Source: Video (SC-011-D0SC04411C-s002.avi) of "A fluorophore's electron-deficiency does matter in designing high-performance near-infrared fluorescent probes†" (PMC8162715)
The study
The authors make near-infrared fluorescent probes for glutathione S-transferases (GSTs) by linking the dye HCy to different receptor units, and test them in solution, cells, tissues and tumour xenografts in mice. The receptor unit is meant to keep the dye quenched until glutathione, with GST as catalyst, reacts with the probe and releases free HCy.

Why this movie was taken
It is part of the first test of the probes in living cells. Human HepG2 liver cancer cells, reported to be rich in the isoenzyme GSTA1-1, are incubated with 10 µM probe in HEPES buffer with glucose. The probe is HCy2 or HCy9; the file does not say which. Red is probe/dye fluorescence (for related still images: excitation 633 nm, emission 680–780 nm). One field, single channel, 6 frames; the printed clock runs from 0 to 25 min 2 s, so about 5 min apart if evenly spaced. No scale bar is given, and no other structures are labelled.

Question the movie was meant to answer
How does the probe's fluorescence in living HepG2 cells behave over time, and where in the cells is it seen?

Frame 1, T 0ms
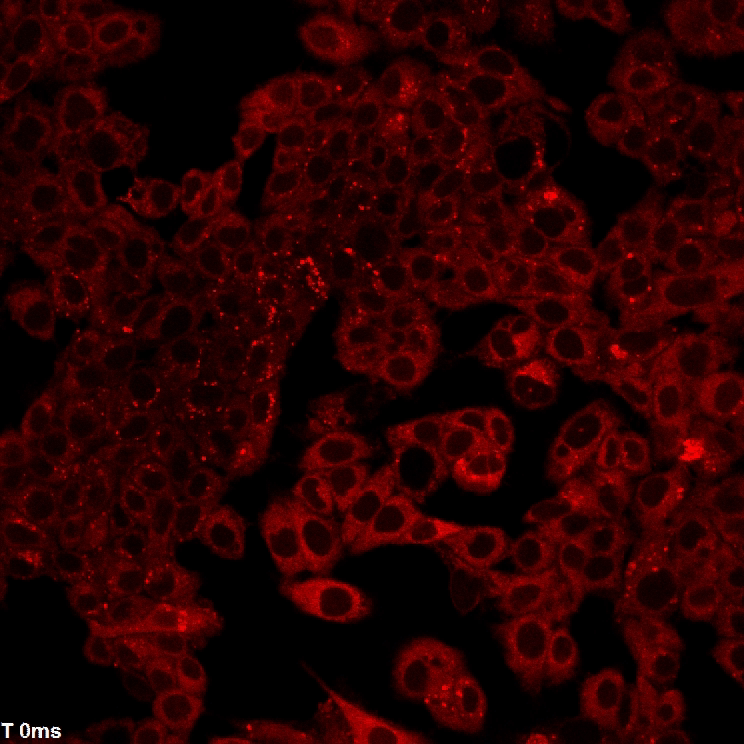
These HepG2 cells, human liver cancer cells growing in islands, carry out the liver's detoxifying chemistry. In the cytosol, GSTs such as GSTA1-1 bind glutathione, make its thiol more reactive and direct it onto electrophilic compounds; in hepatocytes the conjugates are usually then pumped out. The probe imitates such a substrate: it must cross the plasma membrane, and glutathione attack on its receptor unit should then free fluorescent HCy. The movie tests how quickly that signal builds up and where it sits.

At clock zero the cells already fluoresce while the medium stays dark, so some probe has probably entered and been converted before imaging began. Residual fluorescence of intact probe, brightened by binding inside cells, could also contribute, and one channel cannot separate GST catalysis from uncatalysed reaction with glutathione. Dye fills the cytoplasm but is largely excluded from the nuclei, which suggests it is held by cytoplasmic membranes or proteins. Many cells also concentrate it in puncta or clusters beside the nucleus, possibly lysosomes, other vesicles or lipid droplets. Several cells in small groups or alone are brighter than those packed in the large islands, perhaps because more of their surface meets the probe, although enzyme level, glutathione or cell thickness may differ too.

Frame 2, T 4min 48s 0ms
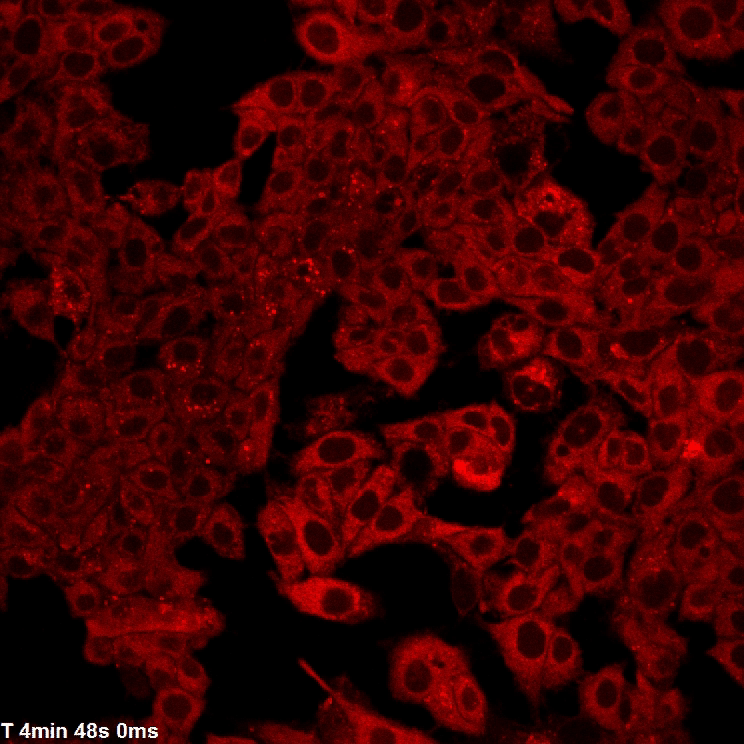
The HepG2 cells are accumulating fluorescent dye faster than they lose it: over nearly five minutes the cytoplasm brightens in most cells, packed islands included, while the medium stays dark. Probe is probably still entering and reacting with glutathione, with GST speeding the reaction, so that released HCy builds up. Continued uptake of weakly fluorescent intact probe could add to the rise.

The gain is mainly diffuse, so many puncta now stand out less from the cytoplasm around them. This fits conversion throughout the cytosol, followed by binding to cytoplasmic membranes or proteins, better than trapping in vesicles alone. Nuclei remain comparatively dark. Some puncta and perinuclear clusters appear or fade, but outlines of nuclei and cells have shifted too, so vesicle movement cannot be separated from a small focus change.

The response is uneven: a few pale cells beside bright neighbours barely gain signal, possibly because they are damaged or low in glutathione or GST.

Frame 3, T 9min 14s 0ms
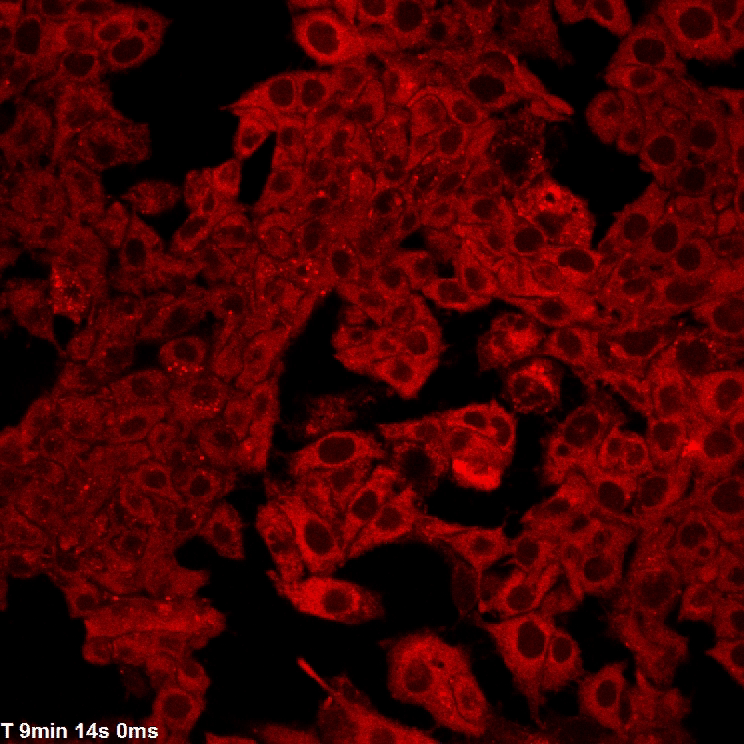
The HepG2 cells are still gaining dye, but more slowly: cytoplasmic signal rises by roughly a seventh, about half the previous pace. The central island gains most, about a fifth, and small groups at its edges follow closely; the left and right islands gain about a tenth. Bright groups farther below change least, so the difference between them and the central island narrows. Cells packed in that island may simply receive probe later, while in the brighter groups probe or glutathione may be limiting or dye loss rising; the section also moves, so a brief lag may not be biological.

Many neighbouring cells are separated by thin dark seams, so the dye is not concentrating at plasma membranes or visibly filling the spaces between cells. Nuclei stay dark, and the medium shows no build-up of exported dye, although dilution could hide it. Puncta thin out in the central island, but some nuclei there also shrink or blur, so a focus shift could explain this and part of the brightening. A few pale cells with scattered puncta still lag, which makes a lasting difference in uptake, enzyme, glutathione or health more likely than a brief delay.

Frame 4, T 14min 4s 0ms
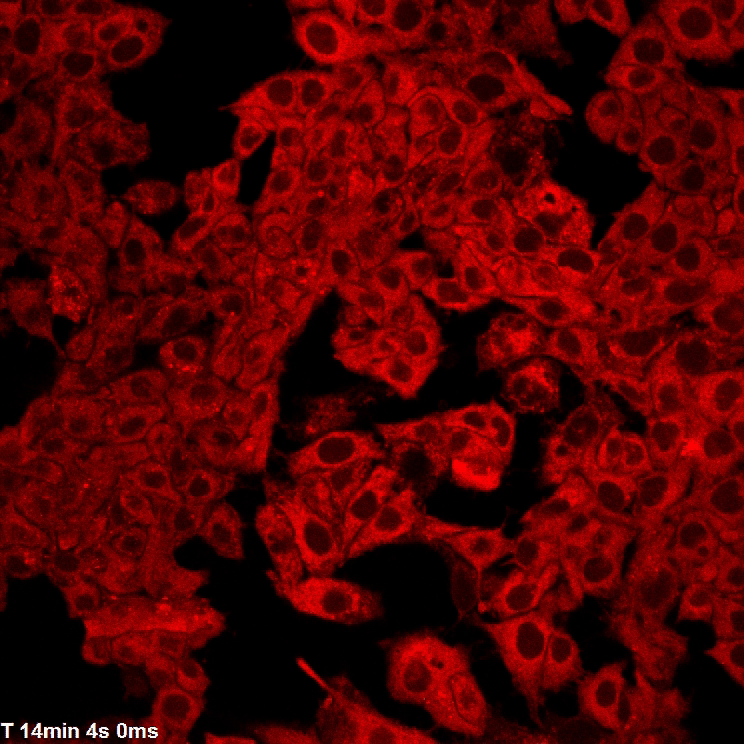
The HepG2 cells are still releasing or taking up dye faster than they lose it, with the clearest diffuse cytoplasmic gain, about a fifth, in the central island. The groups below it, which gained least over the previous interval, now brighten by about an eighth, so they had not reached balance. Supply of probe and glutathione has evidently not yet stopped the rise.

Puncta become fewer or less distinct in the central and left islands. At the lower edge of the central island, one cell keeps puncta around a steady dark centre; they stay about as bright as before while its cytoplasm rises toward their level. In such cells the vesicles or droplets are probably not where newly released dye accumulates, and cytosolic dye increasingly masks them. Elsewhere, puncta beside the dark nucleus of a pale cell dim although its cytoplasm gains little, so vesicle movement, loss of their dye or a change of focal plane must also contribute. Two rounded, vacuolated cells keep their bright perinuclear clusters; these cells may be stressed.

Nuclei and cell borders remain dark, consistent with dye retained by cytoplasmic membranes or proteins.

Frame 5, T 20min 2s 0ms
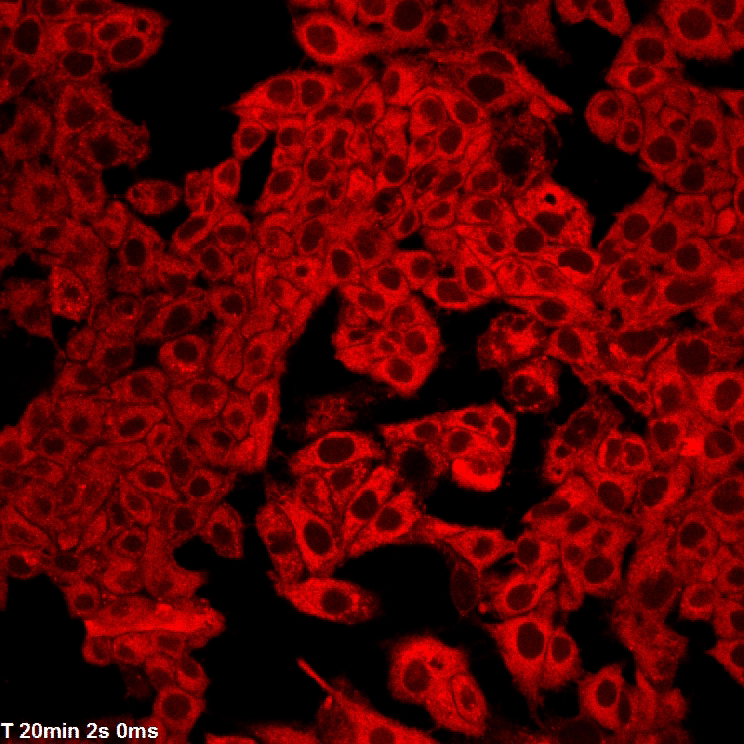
The HepG2 cells are still gaining dye after 20 minutes, but the rise is easing. Cytoplasmic signal increases by about an eighth overall, and in the central island at little more than half its previous rate. A bright group at the upper edge and a lone cell are almost level, so entry and release of HCy may be nearing balance with loss there first. The left island stays dimmer, and the pale cells remain far below their neighbours although they gain too, which suggests lasting differences between cells.

Nuclei stay dark as the cytoplasm around them brightens. A dye as small as free HCy should pass nuclear pores, so it is probably held by cytoplasmic structures. Some cationic hemicyanines collect in mitochondria (PMC8905922), but no such network is resolved here.

More nuclei appear in section with sharp edges, much as at 4 min 48 s, yet the central island's bright puncta do not return with them. Focus alone therefore does not explain their loss; brighter cytosol masking them, or vesicles giving up dye, probably contributes. The two rounded cells still keep bright clusters, around a clearer dark centre in the lower one.

In a bright cell at the right edge of the central island, a sharply bounded dye-free hole has grown to over three times its area at 4 min 48 s while the nucleus has not enlarged. A swelling vacuole or lumen fits better than a static droplet.

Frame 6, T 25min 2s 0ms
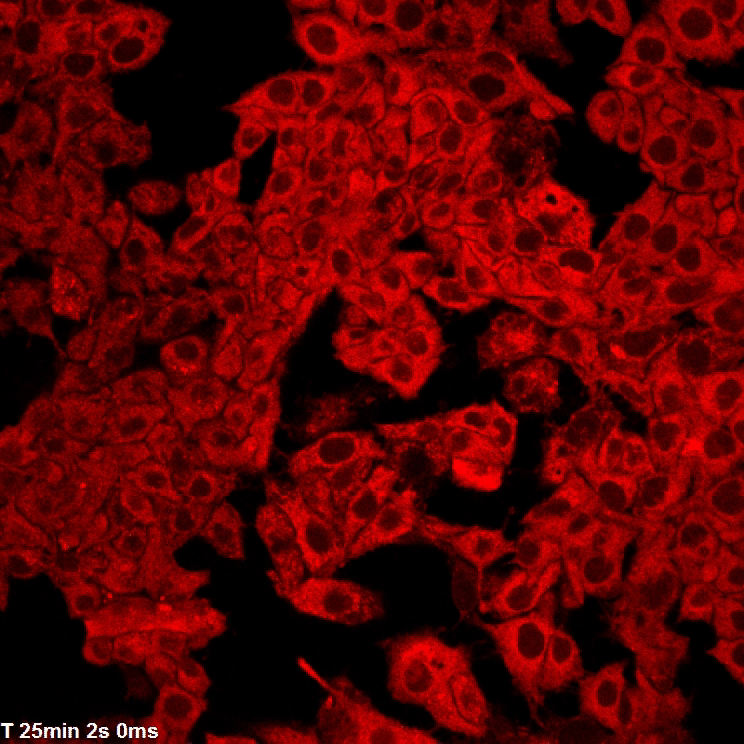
The HepG2 cells show no further gain in dye over these last five minutes: cytoplasmic signal is almost level in the central island and falls by nearly a tenth in the small groups below it, about 3% overall. Release of HCy may be nearing balance with its loss, or the supply of probe may be falling, but this single interval cannot establish a plateau.

The optical section has probably moved within the cells, which could itself hide a continuing rise. Many nuclei shrink or blur together, and granular cytoplasmic dye spreads across the formerly dark nuclei of the pale cell beside the central island and the puncta-rich cell at the left. The lower rounded cell likewise loses its clear dark centre. Bright puncta do not return to the central island, so this shift shows that focus affects which structures are seen without showing that the earlier puncta loss was only focus. The dye-free hole in the bright cell at the island's edge persists at about the same size.

Nuclei still in section remain darker than cytoplasm, and the medium stays dark. Over 25 minutes, then, dye built up in the cytoplasm, unevenly between cells, but the movie cannot assign that rise specifically to GST.

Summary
In HepG2 cells, glutathione should attack the probe's receptor unit, with GST speeding the reaction, and free fluorescent HCy. The signal therefore reflects probe entry, conversion and dye retention together. At clock 0 the cells already carried dye, diffuse in the cytoplasm and concentrated in puncta and perinuclear clusters, so entry and probably conversion had begun. By 4 min 48 s the cytoplasm was about 40% brighter. The rise slowed at 9 min 14 s, when the central island and groups at its edges gained most, then continued at 14 min 4 s and 20 min 2 s, easing in the central island by the latter. At 25 min 2 s no further gain was seen, because release and loss were nearing balance, supply was falling, or a focus shift hid a rise. Cytoplasmic signal had roughly doubled. Nuclei stayed near a fifth to a quarter of the cytoplasmic signal and the medium stayed dark, which suggests that cytoplasmic structures hold the dye. Puncta became less prominent. Focus changes contributed, but in the central island bright puncta did not return when nuclei came back into section, so masking by cytosolic dye or loss of dye from vesicles is also likely. Some pale cells lagged throughout.

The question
The movie answers it partly. Fluorescence in living HepG2 cells rises over about 20 minutes, fastest between 0 and 4 min 48 s. At 25 min 2 s it is roughly level, but one interval cannot prove a plateau. The signal is mainly diffuse in the cytoplasm, with puncta and clusters in some cells, and nuclei are comparatively dark in every frame. Without organelle markers, the compartment holding the dye remains unknown. Without a GST inhibitor, a glutathione-depleted control or a non-reactive probe, the rise cannot be assigned to GST, and focus drift makes its size uncertain. With a different, naphthalimide-based GST probe, HepG2 cells also brightened over about 30 minutes with even cytoplasmic signal, and a GST inhibitor or glutathione depletion removed much of it (PMC7114728); that makes a GST contribution plausible here but does not show it.

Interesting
1. Pale cells beside bright neighbours lag through 25 minutes. They could be low in GSTA1-1 or glutathione, export dye faster, or be damaged. The pale cell at the edge of the central island has a thin-walled, dye-free blister on its free side from clock 0, possibly a membrane bleb, which favours damage in that cell. I am confident of the difference, not its cause. Staining the same cells afterwards for GSTA1-1 and viability, and measuring glutathione or blocking export in parallel, would help separate these.

2. Two rounded cells below the central island have bright perinuclear clusters, and the lower one looks more vacuolated and irregular after clock 0. Probe-induced stress, perhaps through glutathione use, is one possibility; pre-existing damage or focus is another. My confidence is low. Z-stacks with a viability dye, compared with vehicle and light-only controls, would test it.

3. A cell at the right of the central island has a bright cluster at clock 0, then at the same place a sharp dark hole within bright cytoplasm from 4 min 48 s. The hole's area grows more than threefold by 20 min 2 s, while the cell's nucleus does not enlarge, and then holds. A swelling vacuole or bile canaliculus-like lumen fits this better than a static lipid droplet. I am fairly sure the hole is real and moderately sure it grows, because focus also moved; whether it formed during imaging is uncertain. Z-stacks with lipid and canalicular membrane markers would identify it.

